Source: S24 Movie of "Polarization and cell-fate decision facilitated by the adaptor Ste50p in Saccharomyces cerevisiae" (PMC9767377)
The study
The authors expose budding yeast to mating pheromone (α-factor), which can arrest cells in G1 and make them grow a mating projection (shmoo). They follow single cells by time-lapse to examine where Ste50p is, how much of it there is, and how this relates to cell shape.

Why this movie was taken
It is one of two movies used to follow the distribution of Ste50p in individual cells during long pheromone exposure. The study's cells are ste50Δ bar1Δ yeast carrying GFP-tagged STE50 on a low-copy centromere plasmid under its natural promoter; for this experiment they were treated with 2 µM α-factor. Left panel: Ste50p-GFP fluorescence (green, epifluorescence); right panel: DIC of the same field, showing cell outline. The general protocol is one frame every 10 min for 8-12 h; the interval for this file is not stated separately. There are 49 frames, with no printed clock or scale bar. Brightness scaling is not stated.

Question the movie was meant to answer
How is Ste50p-GFP distributed in these cells over time in pheromone, does that distribution change, and does cell shape change?

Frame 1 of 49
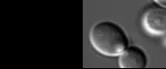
These budding yeast can sense a mating partner's α-factor through the receptor Ste2p, whose G protein frees Gβγ to recruit the Ste5p scaffold and activate the MAPK cascade Ste11p, Ste7p and Fus3p/Kss1p. Ste50p is the adaptor that binds the MAPKKK Ste11p and, through its RA domain, links it to membrane-bound Cdc42p, where the kinase Ste20p can activate it. In other work, strong signalling stops cells in G1 through Far1p and redirects growth into a mating projection. Here the only Ste50p is the GFP-tagged copy, and without the Bar1p protease the cells cannot degrade the pheromone, so the stimulus should last. The experiment asks whether Ste50p moves or changes in amount as cell shape responds.

At this point the cells still have vegetative shapes: the large cell is a smooth ovoid with no projection, joined at a narrow neck to a smaller, rounder cell, probably its bud or a daughter not yet separated. If it is a bud, this cell has passed Start and would probably have to finish division before arresting in G1. Ste50p-GFP is not detectable in any cell, which may mean low abundance, plasmid loss in some cells, or simply display scaling or an unexposed frame, so its starting distribution remains unknown.

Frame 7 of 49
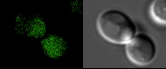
Ste50p-GFP may be accumulating in these cells: the signal is barely detectable at frame 2 and clearly brighter by frame 7, about an hour if frames are 10 min apart. New synthesis would explain a gradual rise. However, all three cells in view brighten together, and some companion movies of this study also begin dim with the empty background rising alongside the cells, so part of this early rise is probably acquisition or display. Both joined cells light up, so plasmid loss does not explain their dark start. The smaller cell is about twice as bright as the larger one, perhaps because plasmid copy number differs.

In the larger cell Ste50p is unevenly cytoplasmic. From frame 5 a weak zone splits its signal, and by frames 6-7 most lies in the half toward the neck, as a rounded body, probably the vacuole, becomes visible between that half and the far end. Exclusion by the organelle is the simplest reading, and no patch persists at the cortex.

The smaller cell is still growing, gaining about a tenth in outline area while the larger hardly changes, as expected of a young daughter or late bud. Neither grows a projection or a new bud, which fits arrest but does not prove it.

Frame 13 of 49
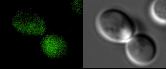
The vacuole, rather than polarity, appears to be shaping where Ste50p-GFP lies in the larger cell. By frames 9-11 its signal forms a crescent along one side, and at frames 10-11 a large, smooth round vacuole fills the opposite side. By frame 13 the vacuole's outline is less distinct and Ste50p-GFP spreads more evenly across the cell. This strengthens the earlier exclusion idea: a soluble protein fills whatever cytoplasm the moving or reshaping organelle leaves, though focus could contribute. The crescent is broad, and no cortical patch persists.

The smaller cell keeps a diffuse signal, brightest near its centre, as expected where epifluorescence passes through the thickest cytoplasm. Its level rises only slightly, and the third cell's a little, so the early steep increase has slowed.

Neither joined cell forms a projection or bud, and they remain attached. Lack of budding over about two hours (at 10 min per frame) makes G1 arrest more likely, but polarised growth has not begun visibly.

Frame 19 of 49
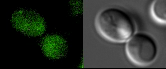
The larger cell is probably still accumulating Ste50p: its GFP signal rises by about two thirds by frame 19 and reaches roughly 85% of the smaller cell's level, which is nearly steady. A shared brightness drift should have lifted both cells alike, so this fits cell-specific synthesis or retention, though focus and the vacuole leaving the light path could contribute.

Organelle rearrangement still best explains the uneven pattern. In frames 14-16 Ste50p-GFP leaves a weak zone on one side of the larger cell, which largely fills by frames 17-19. The smaller cell now shows a large, smooth compartment, probably its vacuole, clear from frame 16 on the side away from its partner. Ste50p is clearly depleted there, to under half of the level on the opposite side at frames 16-18, so exclusion from the vacuole now has support in both cells. No cortical patch persists.

Neither joined cell has budded or polarised after about three hours (at 10 min per frame). Their outlines grow by only about 2-3% over this interval, and the smaller cell's earlier growth is levelling off. The arrest inferred earlier remains plausible, but Ste50p accumulation has not yet been accompanied by projection growth.

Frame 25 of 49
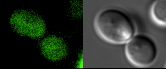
The joined cells appear to be holding rather than polarising. About four hours in (at 10 min per frame), neither has budded or formed a projection; the smaller cell has stopped enlarging and the larger has expanded by only about 4% in this interval. Slow growth without budding fits G1 arrest. Ste50p-GFP in the larger cell now matches its partner: it gains about a third while the partner gains about a tenth, so the difference between them has closed.

In the larger cell Ste50p stays mainly cytoplasmic, somewhat brighter toward the neck in frames 20-21 and 23-24 but more even in frames 22 and 25. This recurring bias could be weak, unstable polarity, though cytoplasm displaced by organelles is at least as likely. The smaller cell supports the second view: as its large compartment loses its clear boundary, by about frame 24, the side it occupied fills with Ste50p-GFP, from about half to about two thirds of the opposite side. Vacuole remodelling or a focus change would do this.

A much brighter neighbour extends further into view at the lower edge, by growth or displacement. If its signal is Ste50p-GFP rather than autofluorescence, expression varies widely between cells, perhaps through plasmid copy number.

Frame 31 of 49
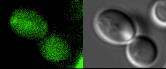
The larger cell's Ste50p pool has shifted its weight to the end away from its partner, reversing the neck-side bias noted earlier. The change is gradual: Ste50p-GFP is only patchily brighter there in frames 26-28, then fills a broad zone from that end to the cell centre in frames 29-31, when the far half is about 1.3 times as bright as the neck half. Total signal rises by about a quarter in both joined cells, so the shift is a redistribution within the larger one rather than a rise peculiar to it. DIC shows granular cytoplasm in the same half and a smoother region toward the neck, so organelle displacement probably still explains most of the bias.

A small brighter spot near the far pole at frame 31 could be early recruitment to a Cdc42p-marked polarity site. It has no stable predecessor in the same place, so a chance fluctuation remains possible until it persists.

The larger cell has also begun to enlarge faster, gaining about 6% in outline area, mostly in length, while its partner stays the same size. The far pole is still smoothly rounded, and after about five hours (at 10 min per frame) neither cell has budded or formed a projection, consistent with arrest while the larger cell keeps growing.

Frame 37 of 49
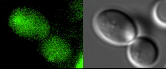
The larger cell now holds an enrichment of Ste50p toward the end away from its partner in every frame of this interval, so the spot first seen at frame 31 was probably not a chance fluctuation. Ste50p-GFP broadens in that half in frames 32-33, tightens into a brighter focus in frames 34-35, spreads at frame 36 and brightens again at frame 37, to about twice the cell's typical level. Granules in the same half rearrange from frame to frame while the enrichment stays, which makes displaced cytoplasm a weaker explanation than before.

Recruitment through the RA domain to a Cdc42p polarity site would fit a focus that varies in size. However, a dimmer margin separates it from the cell edge, and by frame 37 its centre lies about a fifth of the cell length in from the far pole, so it is not clearly cortical; a thick pocket of cytoplasm or an internal compartment remains possible.

The larger cell keeps growing: its outline area has risen by about a quarter since the start, most of it since frame 25, and more in length than in width. The pole is still broad and rounded, so this is general enlargement with modest elongation, not a projection. Its partner keeps diffuse Ste50p and a constant size, and neither buds after about six hours (at 10 min per frame).

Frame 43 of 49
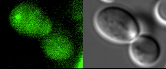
The larger cell loosens its Ste50p enrichment and then rebuilds it as a tighter focus. In frames 38-40 Ste50p-GFP has no compact focus but stays broadly brighter in the far half, about 1.3 times the neck half; by frame 41 it condenses into the most compact spot so far, about twice the cell's typical level, which stays in nearly the same place through frame 43. The far-end bias is therefore persistent and the tight focus recurrent.

In other work, polarity clusters in mating yeast appear, move and disappear before one site stabilises [PMC9027094], so RA-domain recruitment of Ste50p to such a site would be a possible fit. The focus, however, lies about a fifth of the cell length inside the far pole. Epifluorescence could project a patch from the upper or lower cortex there, but an endosome or protein condensate is at least as easy to reconcile with that position. DIC shows no matching organelle.

The partner keeps diffuse Ste50p, so this is not a field-wide effect. The larger cell's growth slows as it reaches about 1.3 times its starting outline area, while the partner's size is unchanged. Neither cell buds or projects after about seven hours (at 10 min per frame), so any polarity site has not narrowed growth into a projection.

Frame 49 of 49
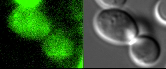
The larger cell's Ste50p enrichment makes a brief, strong surge and then disperses. Its focus persists through frame 44, loosens and weakens in frames 45-46, becomes by far the largest and brightest yet at frame 47, stretches into a crescent beneath the far pole at frame 48 and is mostly diffuse at frame 49. A polarity site recruiting Ste50p could flare and collapse like this. However, the whole cell brightens by about a quarter in the single interval to frame 47, against about 6% in its partner, and at the same moment a large round compartment, probably the vacuole, becomes sharp in the cell's middle while Ste50p-GFP also brightens near the neck. A swelling or fusing vacuole squeezing cytoplasm toward both ends, or a shift of focus, explains this combination at least as well as recruitment. The focus itself saturates at frame 47, so its peak is not measurable.

Between frames 43 and 49 Ste50p-GFP rises by nearly half in the larger cell and by about a third in the partner, suggesting further accumulation, though glare from the intensely bright neighbour, which presses against the larger cell from about frame 44, could add to it.

After about eight hours (at 10 min per frame), neither joined cell has budded or formed a projection, consistent with prolonged arrest but not proving it. The larger cell's outline flattens where the neighbour touches it, so its late growth cannot be judged.

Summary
Yeast sense α-factor through Ste2p, and freed Gβγ assembles the Ste5p-scaffolded MAPK cascade. Ste50p links the MAPKKK Ste11p to Cdc42p at the membrane, where Ste20p can activate it. In other work, strong signalling arrests cells in G1 and directs growth into a projection.

Times here assume 10 min per frame. Ste50p-GFP is undetectable at frame 1 and brightens over the first hour in all cells, partly, it seems, through acquisition or display. The larger cell then catches up with its brighter partner by about 4 h (frame 25), and both keep brightening. Ste50p is mostly cytoplasmic, and its early uneven pattern probably reflects exclusion from the vacuole, seen in both cells. From about 5 h (frames 29-31) the larger cell concentrates Ste50p toward the end away from its partner: a focus tightens, loosens, re-forms at frame 41, surges at frame 47 and is mostly diffuse by frame 49. The partner forms no focus. The smaller cell grows by about a quarter in outline area over the first 3 h and then stops; the larger grows by about 30%, mostly between frames 25 and 43. Neither buds or projects in about 8 h, consistent with prolonged G1 arrest.

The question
The movie answers the question partly. Ste50p is mainly diffuse in both joined cells, apart from vacuole exclusion (frames 13, 19, 25). In the larger cell its distribution changes: a broad far-end bias lasts from about frame 29 to frame 48, and within it a tight focus comes and goes (frames 34-35, 41-44, 47). No projection appears at any frame. The larger cell does change shape modestly: between frames 20 and 42 its length grows by about 15% and its width by about 7%, with a rounded pole. Ste50p abundance seems to rise, most safely judged from the larger cell gaining on its partner between frames 13 and 25 (from about half its level to parity); hidden weak signal, early brightening shared by all cells and late glare limit quantification.

The frames do not establish whether the enrichment is cortical recruitment or displaced cytoplasm. The focus lies about a fifth of the cell length inside the far pole, and the frame 47 surge coincides with a sharply outlined vacuole. Two cells, with no untreated control or projecting cell in this field, cannot show that unstable localisation explains the lack of a projection.

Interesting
First, the larger cell's focus recurs near the same end, away from the neck. It could be a Cdc42p site that is never stabilised enough to direct wall growth, or cytoplasm or an internal compartment beside the vacuole. In the companion movie of a single cell, bright Ste50p crescents sit at the cell edge around a growing vacuole, so both processes may act together. Recurrence is fairly certain, its identity is not. Confocal stacks with Bem1p or a Cdc42-GTP reporter, a vacuole dye and an RA-domain mutant would separate these.

Second, the joined cells reach similar Ste50p levels, yet only the larger forms a focus, and only the larger is growing at that time. In other work, G1-arrested cells that do not form a projection still grow, isotropically [PMC4831791]; here growth is slightly elongating. Whether focus and growth are linked cannot be told from one cell; many cell pairs, integrated STE50-GFP and a constant second fluorophore would test it.

Third, some neighbours are far brighter (lower edge by frame 25; abutting the larger cell from about frame 44). They could carry many plasmids or be dying and autofluorescent. I cannot tell which; a viability dye, an untagged strain and plasmid counting would.

